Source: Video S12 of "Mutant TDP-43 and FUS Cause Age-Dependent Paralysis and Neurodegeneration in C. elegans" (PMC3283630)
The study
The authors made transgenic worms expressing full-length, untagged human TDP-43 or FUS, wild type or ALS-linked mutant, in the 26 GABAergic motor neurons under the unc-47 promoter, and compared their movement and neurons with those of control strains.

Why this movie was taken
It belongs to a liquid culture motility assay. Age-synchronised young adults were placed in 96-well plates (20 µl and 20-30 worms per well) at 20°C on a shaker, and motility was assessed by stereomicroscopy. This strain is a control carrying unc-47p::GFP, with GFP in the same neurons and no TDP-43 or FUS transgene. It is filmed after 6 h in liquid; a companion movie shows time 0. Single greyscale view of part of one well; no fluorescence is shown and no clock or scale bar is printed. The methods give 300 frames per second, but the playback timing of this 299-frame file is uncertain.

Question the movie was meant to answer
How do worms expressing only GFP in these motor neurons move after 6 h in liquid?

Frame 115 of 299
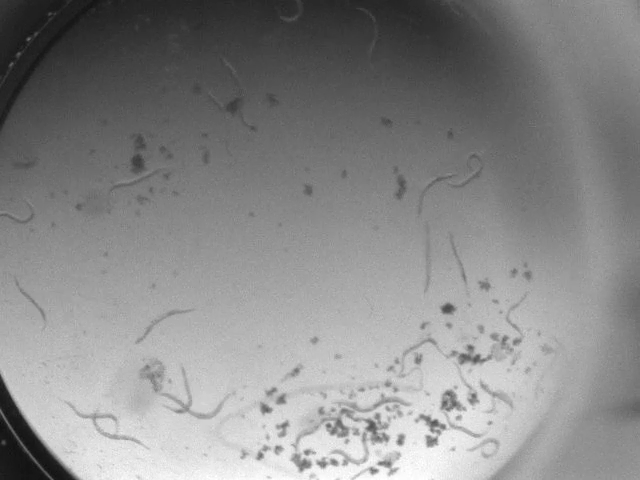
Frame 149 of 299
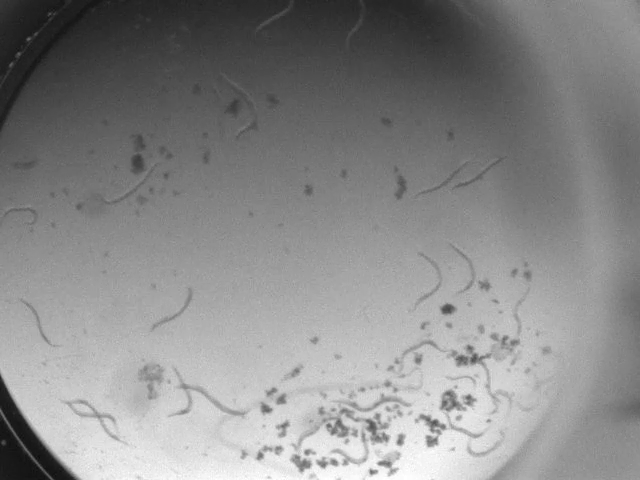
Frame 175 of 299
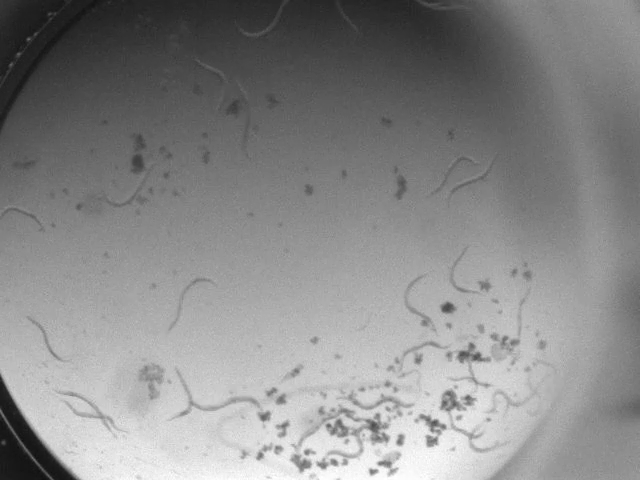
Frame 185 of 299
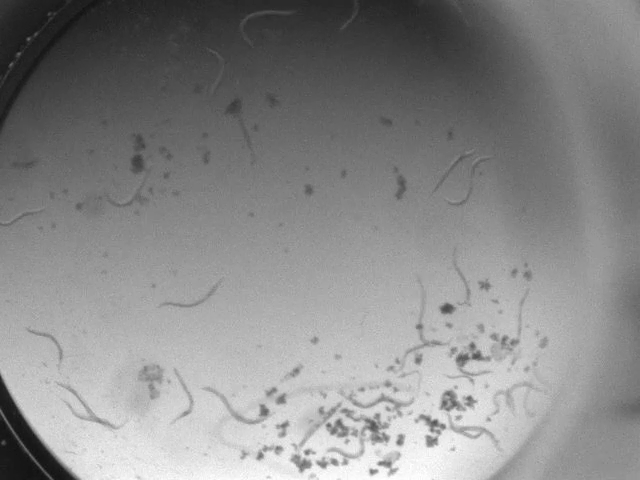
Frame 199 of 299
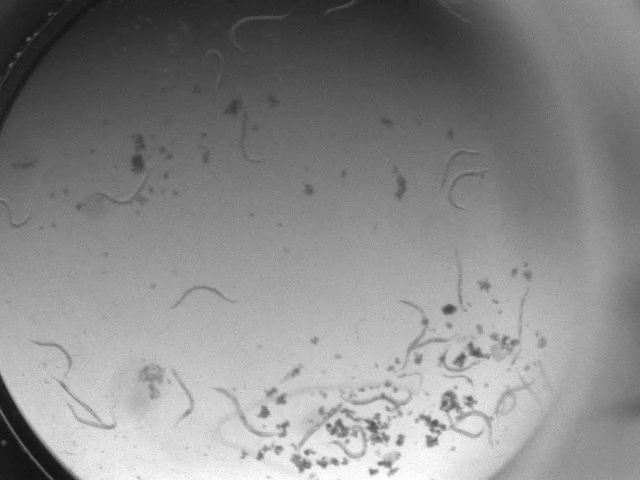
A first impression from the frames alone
A swimmer appears to roll about its long axis at a near-regular interval while thrashing. Seen: the body looks straight, short and dark at one tip around frames 191, 227, 262 and 297 (sampled at 188, 228-230, 264 and 299), about 35 frames apart, with deep in-plane bends between. It also looks straight at 86 and short at 120 and 154, which roughly extends the series backward. Established: C. elegans bends in its dorsoventral plane, so a tilted bending plane hides bends from above. Inference: the bending plane may rotate steadily, about once per 2.5 thrashes, rather than tipping at random. That would explain both the earlier 'weak spell' and the apparent 21-frame cycle. A regular roll coupled to swimming would be a 3D gait feature that the assay misreads as weakness. Only one worm and few repeats support it.

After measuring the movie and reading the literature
A swimming worm rolls steadily as it thrashes
One control worm appears to turn about its own long axis as it swims, about once every five thrashes, so its bends vanish from the camera's view every 35 frames or so; rolling of this kind has already been measured in a wild-type worm, at a slower rate per thrash.

What cannot be tested comes first: there is one camera and no side view, so rotation in one direction is inferred, and its cause is untested. The claim below concerns one worm, five edge-on events and four fully observed phase steps.

C. elegans bends in its dorsoventral plane. If that plane turns as the worm thrashes, a top view should show bends that fade and return, a body that shortens with one end seen end-on, and bends that reverse direction across each fade. The focal worm shows all three in frames 127-299. It darkens and shortens near 152, 192, 228, 262 and 297, 34-41 frames apart. A secondary event at 234-236 was merged with 228; counted separately it weakens the regularity.

Direction is the decisive test. With the thrash period measured only inside bursts (14.15 frames), phase steps across the four nodes are 136, 155, 195 and 146 degrees; rolling predicts 180, rocking 0. They lie nearer 180 at all four, but three fall short of it. A turning plane explains 75% of bend variance, rocking 61%, one rhythm 51%, and none of 60 rocking surrogates matched that advantage. The fit implies about five thrashes per full turn. It also explains why a simple spectrum shows a 17-frame rhythm when the worm beats every 14.

The claim fails before frame 127. In frames 86-118 the worm is shallowly bent and not shortened, so neither the backward extension nor the edge-on explanation of the earlier weak spell is supported. Timing faults in the file lie away from the nodes.

Across 21 thrashing tracks in six movies, 13 have no dark-and-short event and 8 have at least one, including a debris overlap. Only the focal worm shows the regular 35-frame series, and a neighbour's straight spell fits rocking better. One wtFUS worm in Video S8 fits rolling best over frames 1-160 (0.84, against 0.65 and 0.46), with dark-tipped straight frames at 72 and 132 and about ten thrashes per turn; over its whole track the fit drops to 0.62. So a comparable roll was seen in 1 of 5 other movies.

The source paper scores only percent paralysed (Figure 10), and the passages I read do not mention rolling. The phenomenon is published: light-field 3D imaging of a wild-type swimmer fitted the same form, with a bending plane turning 8.5 times slower than the thrash. What is left as new is a faster ratio in one animal, and a caution that rolling can distort a top-view bend count. Its effect on this paper's paralysis score is probably small (inference).

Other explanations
1. Rocking to edge-on and back, about 8%. For: gives periodic shortening. Against: phase steps near 180 rather than 0 at 4 of 4 nodes; 0 of 60 rocking surrogates match.
2. Genuine weak spells or pauses, about 3% for 127-299. For: bends look small near the nodes. Against: projected length falls by about 40% at 192, and the tip is end-on. For 86-118 this rival is alive: shallow bends with no shortening, though bend timing hints at one slow phase reversal.
3. Irregular tipping that happens to look regular here, about 6%. For: five nodes, and dark-and-short events in other worms are mostly sporadic. Against: interval CV 8.9%.
4. Encoding or tracking artefact, about 1%. Timing faults fall at 90, 120, 180, 240 and 270, away from the nodes, and dark tips are visible by eye.

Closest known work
PMC6040744 (Shaw et al., PLoS One 2018), opened. SAME: a wild-type C. elegans swimming in buffer steadily changes its plane of oscillation; 3D data fit a rose curve, the same cos x cos form used here, and the authors call it the 'rolling frequency'. DIFFERENT: k = 8.5 +/- 0.3 in one wild-type animal imaged in 3D; here about 5 in an unc-47p::GFP worm from one top view, and about 10 in one wtFUS worm. LEFT AS NEW: only a faster ratio in one animal, and its distortion of a top-view bend record.
PMC10939432, PMC4102393 and PMC2729753 (swim analysis) came up in searches and were not opened. Bilbao et al. 2018 on roll manoeuvres is recalled from memory; the search did not return it, so it is a lead only.

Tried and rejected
- Series back to 86 and 120: not supported.
- Earlier weak spell as deep bends seen edge-on: not supported.
- Main-movie track 6: straight spell near 94-121, but rocking fits better than rolling (0.83 against 0.68). This speaks against a shared steady roll.
- An envelope-node detector across tracks found no node in the focal worm itself, so its blanks were discarded; the dark-and-short detector, which finds the focal events, was used instead.
- Whole-track fits of other worms are spoiled in places by swapped skeleton ends and frequency drift.
- Video S10 flags: track 11 overlaps debris; track 3 is an end-on coil, not a periodic roll.
- Video S8 worm over all 237 frames: rolling R2 falls to 0.62 (rocking 0.50, single 0.34), so its roll is not steady throughout.

